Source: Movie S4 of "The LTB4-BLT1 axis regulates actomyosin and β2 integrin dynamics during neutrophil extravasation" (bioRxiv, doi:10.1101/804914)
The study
The authors inject heat-killed E. coli bioparticles into the hind footpad of mice and use intravital two-photon microscopy in anaesthetised animals to ask what the lipid attractant LTB4 and its receptor BLT1 do in neutrophils in blood vessels. Alox5-/- cells cannot make LTB4; Blt1-/- cells lack its receptor.

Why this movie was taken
It compares donor neutrophils of three genotypes in recipients that all lack BLT1. Bone marrow neutrophils were dyed with CellTracker Green CMFDA (green) and injected into the tail vein of Blt1-/- mice; vessels are labelled with anti-CD31 antibody (blue). Three panels, left to right, are labelled by donor genotype: WT, Alox5-/-, Blt1-/-. Each is a maximum projection of a z-stack, filmed from about 1.5 h after bioparticle injection, with roughly 6-10 s between stacks. Each panel has its own clock (min:sec), and the clocks end at different times, about 12 to 14.5 min. Scale bars 50 µm.

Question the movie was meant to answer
How do neutrophils of each donor genotype behave in and around the vessels of an inflamed Blt1-/- footpad, and do they differ?

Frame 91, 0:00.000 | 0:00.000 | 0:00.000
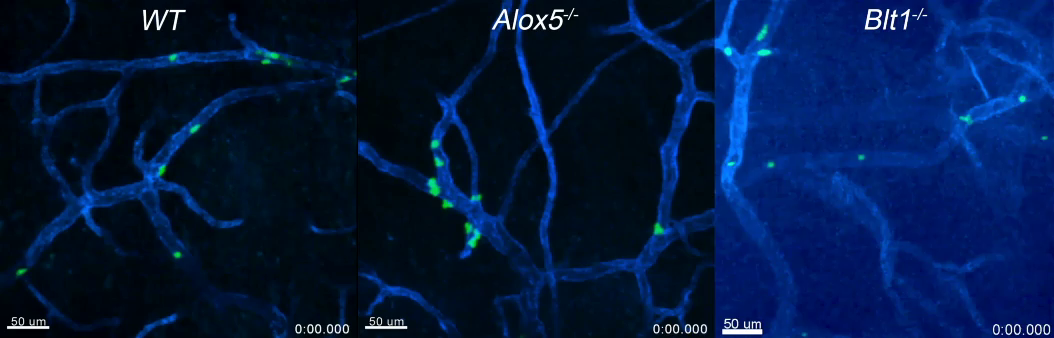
The footpad's microvessels are recruiting neutrophils about 1.5 h after heat-killed E. coli arrived. Anti-CD31 outlines the endothelium, and CMFDA marks only the transferred neutrophils, so the recipient's own leukocytes are present but unseen. In inflamed venules generally, neutrophils roll on selectins, arrest through β2 integrins, crawl along the endothelium and then cross it into the tissue. LTB4, made through 5-lipoxygenase (Alox5) and sensed by BLT1, can promote arrest and relay recruitment between neutrophils.

The recipients lack BLT1 but should still make LTB4. WT donors can therefore make and sense it, Alox5-/- donors can sense LTB4 from host cells but add none, and Blt1-/- donors cannot respond through BLT1. Comparing them separates a neutrophil's need to sense LTB4 from its need to produce it.

At the start, donor cells of all three genotypes have reached the inflamed bed, and nearly all lie in or against vessels. WT cells are scattered, with a small group near an upper branch; Alox5-/- cells are concentrated along one vessel segment; Blt1-/- cells are mostly dispersed, many compact and rounded. One frame cannot distinguish rolling, arrested or crawling cells, and the projection cannot separate luminal from perivascular ones. The local density differences may simply reflect the field chosen or donor delivery.

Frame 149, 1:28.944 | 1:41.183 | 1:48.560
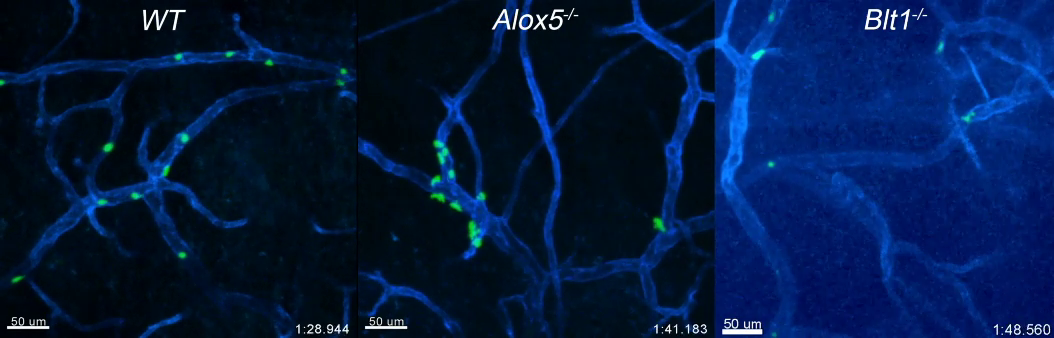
Donor neutrophils now separate into cells that hold on to the endothelium and cells that pass through. Among WT cells, the initial upper group breaks up within about 14 s, and several more pass along that same vessel near 0:42, too fast for crawling and probably rolling; one of them stops there and stays. Others persist at side branches and junctions, some creeping slowly along the wall, so more cells occupy this bed than at the start.

Alox5-/- neutrophils mostly stay in their original cluster, changing shape and shifting a little, which suggests firm adhesion with local crawling. Away from the cluster, a cell at a junction of the right-hand vessel starts on the vessel, then from about 1:04 stretches beyond its wall, probably beginning to leave. Loss of their own LTB4 synthesis therefore does not abolish retention; host LTB4 or other signals could support it.

Blt1-/- traffic is mostly transient: moving cells cross the connecting vessel and are gone within a minute, and a row of spots in the large vessel near 1:31, perhaps one cell caught at successive depths, soon disappears. Three cells nevertheless hold throughout, one at each end of the connecting vessel and one at the upper fork of the large vessel, while a fourth creeps downstream from that fork and is lost by about 1:14. Adhesion therefore does not strictly require BLT1. Flow and vessel differences could also contribute.

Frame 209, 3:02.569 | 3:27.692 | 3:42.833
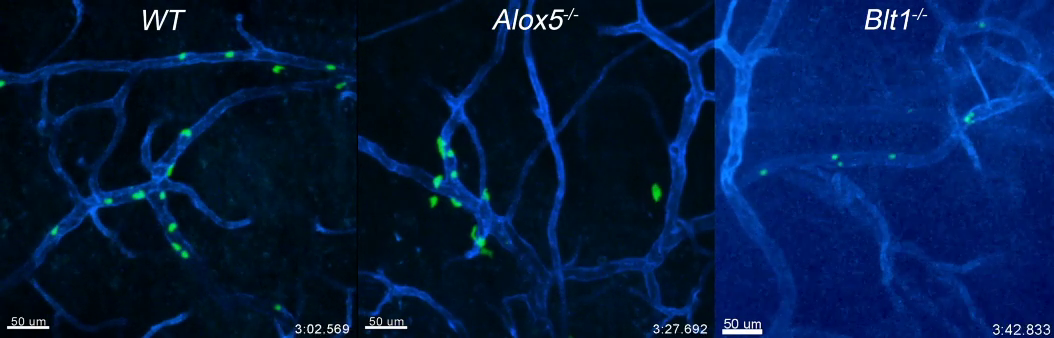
At least two Alox5-/- neutrophils have now left vessels and entered tissue. The cell that was stretching beyond the right-hand vessel comes clear of the wall between about 2:08 and 2:18, then travels alongside the vessel as an elongated cell, covering roughly 37 µm between 1:41 and 3:28. That speed, about 20 µm/min, fits active interstitial crawling. A second cell peels off the lower margin of the cluster and is detached by about 2:40. The projection does not show where the endothelium was breached, but neither cell needs its own LTB4 to leave or move; host LTB4 or other attractants could guide them. Most of the cluster persists, with another cell reaching past its lower margin.

WT neutrophils accumulate in a lower branch, from one cell to several within seconds of streaked arrivals near 1:40 to 1:57, so rolling cells are being captured there. Another edges off the upper vessel, probably extravasating.

Blt1-/- neutrophils mostly keep passing through: a row in the branch beside the junction near 2:28 is largely gone by 2:45, as signals move on through the connecting vessel at roughly 4 µm/s, consistent with slow rolling. Traffic therefore fluctuates. The two cells at the ends of the connecting vessel still hold, but the one at the upper fork, held since the start, is gone by about 3:09, so arrest without BLT1 can be reversed. None clearly enters tissue yet.

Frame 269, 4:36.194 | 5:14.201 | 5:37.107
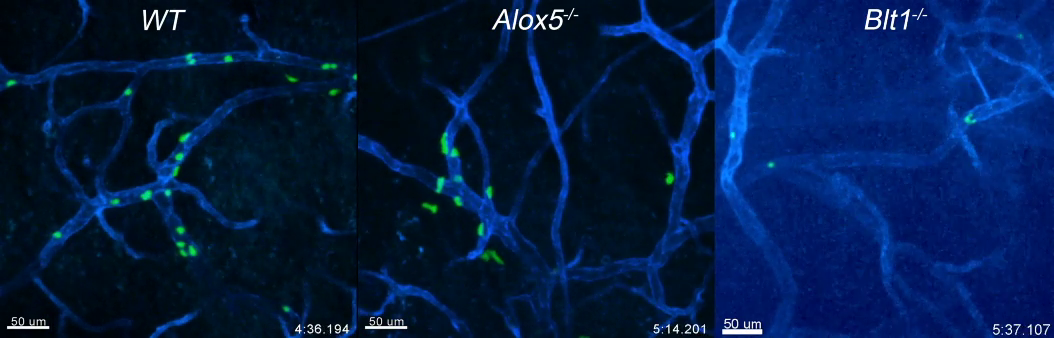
WT neutrophils are still being captured from the blood. A cell appears in the arm above the junction at 3:35 and has settled among its neighbours by 3:49, and another holds in a side branch from about 4:03. A streaked signal in the arm at 4:03 has gone by 4:08, when a streak lies in the lower branch, and by 4:13 that branch holds one more cell. Rolling and arrest, probably of the same cell, have thus been caught in about 10 s. The lower branch now carries a tighter group, but LTB4 relay between cells is only one possible explanation. The cell that edged off the upper vessel is now clear of it and elongated in tissue, supporting extravasation.

Alox5-/- neutrophils keep their vessel-bound cluster. The cell already detached from its margin moves farther out, and another at the lower end leaves the wall. The earlier interstitial migrant turns back toward its vessel and now lies against the wall, so it is motile but not steadily heading away.

Blt1-/- neutrophils, or one cell sampled repeatedly, pass along the connecting vessel toward the larger one within about 40 s. The cell at the junction end has held since the start, more than 5 min, so it is firmly arrested. The far end also stays occupied, although that cell shifts by about 12 µm as others pass and could have been replaced. None visibly enters tissue.

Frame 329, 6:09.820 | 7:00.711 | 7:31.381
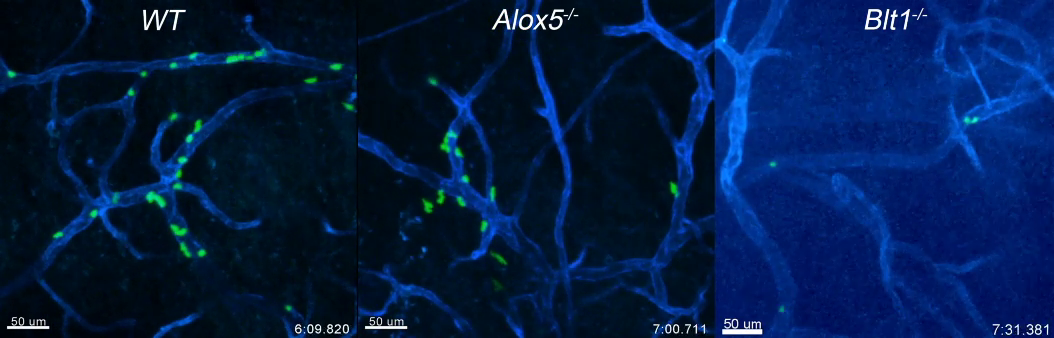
WT neutrophils keep accumulating where they are already held, and some continue into tissue. Near 5:04 a new cell stops beside one already held at the mouth of the lower branch, and the compact group persists to 6:09. Arrivals in the upper vessel are also caught: a streak at 5:51 leaves an extra cell resting against an arrested one by 5:56, and a fresh streak lies there at 6:09. Stopping next to held cells would fit LTB4 relay but does not prove it. In the arm above the junction, a cell lengthens along the wall from about 5:32 and by 6:09 projects beyond its flank, probably starting to leave. A second WT cell moves beyond the wall near the upper right vessels, roughly 24 µm in 1.5 min, a crawling speed.

Alox5-/- neutrophils retain their cluster while several cells now occupy the adjacent tissue, the latest joining it from the cluster's edge by about 6:55, and the two lower cells move farther from the vessel. The earlier migrant extends changing lobes and creeps along the outer wall, still motile but confined.

Blt1-/- traffic remains fast: one signal, if a single cell, covers about 80 µm of the connecting vessel in 17 s, consistent with rolling. The junction cell stays arrested while changing shape, and the far end of the vessel remains occupied, strengthening the case for BLT1-independent arrest, yet none visibly enters tissue.

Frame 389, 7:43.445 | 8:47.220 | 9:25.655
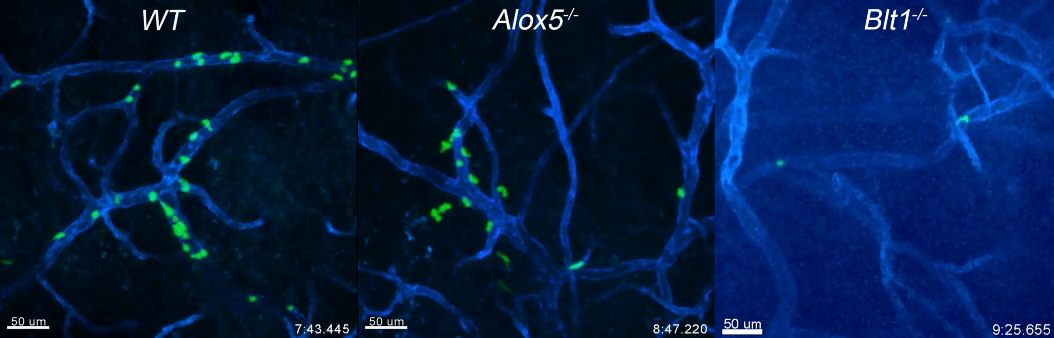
WT neutrophils are consolidating their hold on the vessels. The row in the upper vessel is built by successive captures: the cells that streaked in at 6:09 and 6:28 are each at rest within about 10 s and still held at 7:43. In the lower branch, the upper compact group stretches down along the wall toward cells already there, fitting intravascular crawling; the column that looks almost continuous at 7:43 is partly a passing streak, since gaps separate the clumps just before. LTB4 relay would fit this clustering but is not tested here. The tissue cell near the upper right vessels crawls about 29 µm in 1.5 min to join others there. The cell that left the arm's flank lies outside it, then reaches back across the vessel from about 7:15.

Another Alox5-/- neutrophil appears at the lower vessel junction by 7:16 and stays, elongated, to 8:47, while a streak in the neighbouring branch soon vanishes. Capture and passage thus coexist in these cells. One cluster cell bulges beyond the wall, probably extravasating, and the earlier migrant rounds up against its vessel, overlapping its edge.

Two Blt1-/- positions, one at each end of the connecting vessel, have stayed occupied since the start, now over 9 min. At the junction end a second cell slows from about 8:40, creeps some 17 µm in 20 s and meets the held cell. Others appear only briefly in the large vessel, so arrest occurs without lasting accumulation or visible tissue entry.

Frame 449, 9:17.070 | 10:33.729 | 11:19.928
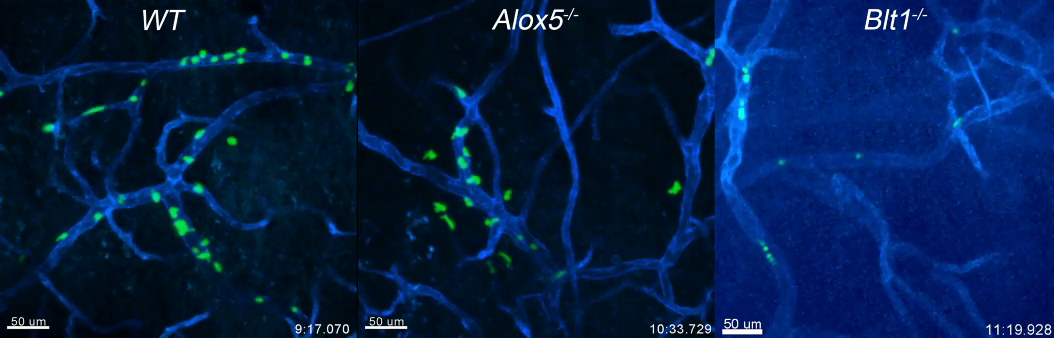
Neutrophils of both LTB4-sensing genotypes are now moving away from vessels in plain view. The WT cell that lay against one flank of the arm above the junction spans the vessel at 7:57, emerges on its other side by about 8:20 and crawls clear, moving 28 µm in 80 s. Because it was already outside one flank, it has probably crawled over or under the vessel, and this crossing should not be read as transmigration from the lumen. In the lower branch the upper group slides down to meet the middle clump by about 8:25, and a newly arrived WT cell goes from the junction at 8:44 to the branch's upper end by 8:49 and stays. Recruitment and local rearrangement therefore proceed together; LTB4 relay remains only a possibility.

The Alox5-/- cell that bulged from the cluster is now in tissue, supporting extravasation, while the earlier migrant lets go of the right-hand vessel again and extends lobes beside it. New cells also lodge in the clustered segment from about 9:00 and in the upper right vessel, so capture has picked up. Making their own LTB4 is thus dispensable for adhesion and exit; host LTB4 could suffice.

Blt1-/- neutrophils appear as brief rows in the large vessel at 10:05 and 11:19, consistent with rolling. At the junction the held cell remains, while one cell moves on into the connecting vessel by 9:31, halts for about 50 s, then slides away and is halted again farther along from about 11:14. Such stop-and-go movement suggests brief adhesion that is not stabilised. None visibly enters tissue.

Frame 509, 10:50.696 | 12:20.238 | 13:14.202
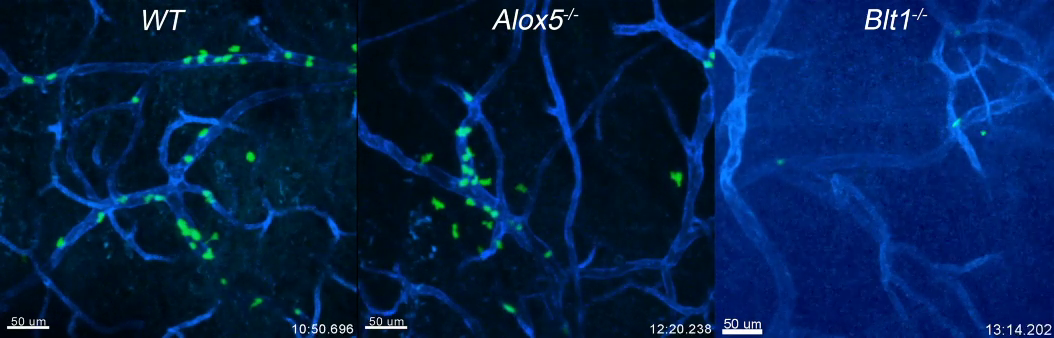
WT neutrophils are redistributing between retention, release and tissue migration, and the number held has stopped rising. The cell that left the arm above the junction crawls another 26 µm or so in about 1.5 min and rounds up, well away from the vessel. In the lower branch, the clumps persist while one cell extends sideways off the wall, probably extravasating. Adhesion is reversible, since an elongated cell in the upper left side branches leaves by 10:18, though a rounded one at their fork keeps its hold. Two others hold at the far end of the upper vessel from 9:50.

Alox5-/- neutrophils keep gaining in the clustered segment, and newly held cells extend it to its lower junction. Several others crawl in the adjacent tissue, but none there moves more than about 12 µm in this time, so they remain motile yet local without making LTB4.

Blt1-/- neutrophils in the large vessel clear quickly. The stop-and-go cell in the connecting vessel stays put until about 11:48, then advances some 70 µm in 45 s and appears to turn into the side branch near 12:40, where another cell had stopped for only about 35 s. Both long-held cells remain. A spot beside a branch at 13:14 appears too abruptly to call tissue entry.

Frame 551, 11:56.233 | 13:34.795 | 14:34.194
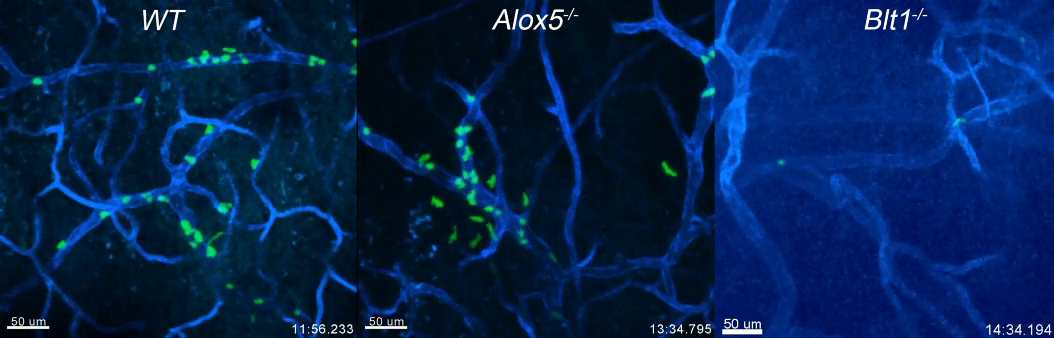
WT neutrophils keep crawling inside vessels and pushing out of them. Two cells in the branch beside the junction creep along its wall, and from about 11:23 one extends a pointed protrusion beyond the endothelium that persists to 11:56, probably early transmigration. The lower-branch cell lengthens its sideways extension but stays tethered, so exit can stall. The rounded tissue cell barely moves; a capillary comes into view beside it, probably through a depth shift.

Alox5-/- neutrophils still gain adherent cells, with new ones holding for roughly 30-40 s in the left and right vessels, while tissue cells change shape and crawl locally.

Blt1-/- signals appear successively down the large vessel from 13:42 to 14:05, then vanish, fitting rapid passage. The ambiguous spot beside the branch is already gone by 13:20, so it was not sustained tissue entry. Both ends of the connecting vessel have now stayed occupied for the whole 14.5 min, so arrest without BLT1 can be durable even though it draws in no lasting neighbours.

Overall, these fields suggest that sensing LTB4 matters more than making it for accumulation and exit, since host LTB4 could supply Alox5-/- cells, but one field per genotype cannot exclude differences in flow or delivery.

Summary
Neutrophils entering inflamed microvessels roll, arrest, crawl and cross the endothelium. LTB4 made through Alox5 and sensed by BLT1 can reinforce these steps. Here only the donor cells can respond through BLT1, while host cells should still make LTB4; platelets, for example, can supply LTB4 that recruits neutrophils (PMC12083915).

WT neutrophils start sparse (0:00), then accumulate in the lower branch by 3:02 as rolling cells are captured. From about 6:14 a row builds in the upper vessel, cell by cell, and persists to the end; the number held levels off after about 10 min. Cells leave vessels from about 2:40, and one that edges out of the arm above the junction near 6:09 is crawling in tissue by 8:26.

Alox5-/- neutrophils are already clustered on one segment at 0:00. They hold it throughout and gain adherent cells from about 9:00. One is in tissue by about 2:18, a second by about 2:40, several by 7:00 and more by 13:34.

Blt1-/- neutrophils mostly pass through in brief bursts, such as at 3:42 and 11:19. A few arrest, two positions staying occupied for the whole 14.5 min, but the field is nearly empty at 14:34 and none visibly enters tissue.

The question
Donor genotypes do differ. WT and Alox5-/- neutrophils adhere, accumulate and migrate into tissue, whereas Blt1-/- neutrophils mostly transit, with few arrests, no lasting accumulation and no visible exit. The starting frames show donors of all three genotypes in the bed; the frames at 6:09/7:00/7:31 and the last ones show the divergence. A neutrophil's ability to sense LTB4 therefore seems to matter more than its ability to make it, probably because host LTB4 substitutes. The companion movie of Alox5-/- recipients fits this: with neither host nor donor making LTB4, Alox5-/- donors stay few and on vessels in the frames sampled.

The movie answers this partly. The contrast is clear, but there is one field per genotype, the vessels differ, flow and delivery are unmeasured, Alox5-/- cells start clustered, and projections blur luminal and perivascular positions.

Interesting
Arrest without BLT1: one Blt1-/- neutrophil holds at the junction end of the connecting vessel from first frame to last, and the other end stays occupied too, yet neither gathers lasting neighbours. Another advances by stops of about 50 and 35-40 s, then leaves. BLT1 may act after initial arrest, in stabilisation, recruitment of neighbours or exit. In inflamed cremaster, losing platelet LTB4 left luminal neutrophil accumulation unchanged but reduced extravasation (PMC12083915). Confidence is high for the holding at the junction and low for the step. Tracking dwell times beside co-transferred, differently dyed WT cells, with β2-integrin or chemokine-receptor blockade, would test this.

Recruitment hotspots: WT and Alox5-/- neutrophils concentrate on particular segments while nearby vessels stay nearly bare. Local endothelial adhesion molecules, flow, or bioparticles and sentinel cells nearby could cause this; in other tissues perivascular mast cells create exit hotspots (PMC9672103). I am confident of the pattern, not the cause. Imaging labelled bioparticles, mast cells, ICAM-1 and flow together would help.

Restrained tissue migration: an Alox5-/- cell leaves its vessel, turns back, rests against the wall and lets go again, while a WT cell leaves one flank of its vessel, passes across it, crawls some 55 µm, then rounds up and barely moves. Perivascular cues or weak gradients may restrain them; neutrophils elsewhere crawl along pericytes for about 20 min before leaving the vessel wall (PMC9672103). Confidence is low, since these are single cells. Three-dimensional tracking of many cells, with labelled pericytes and macrophages, would test this.

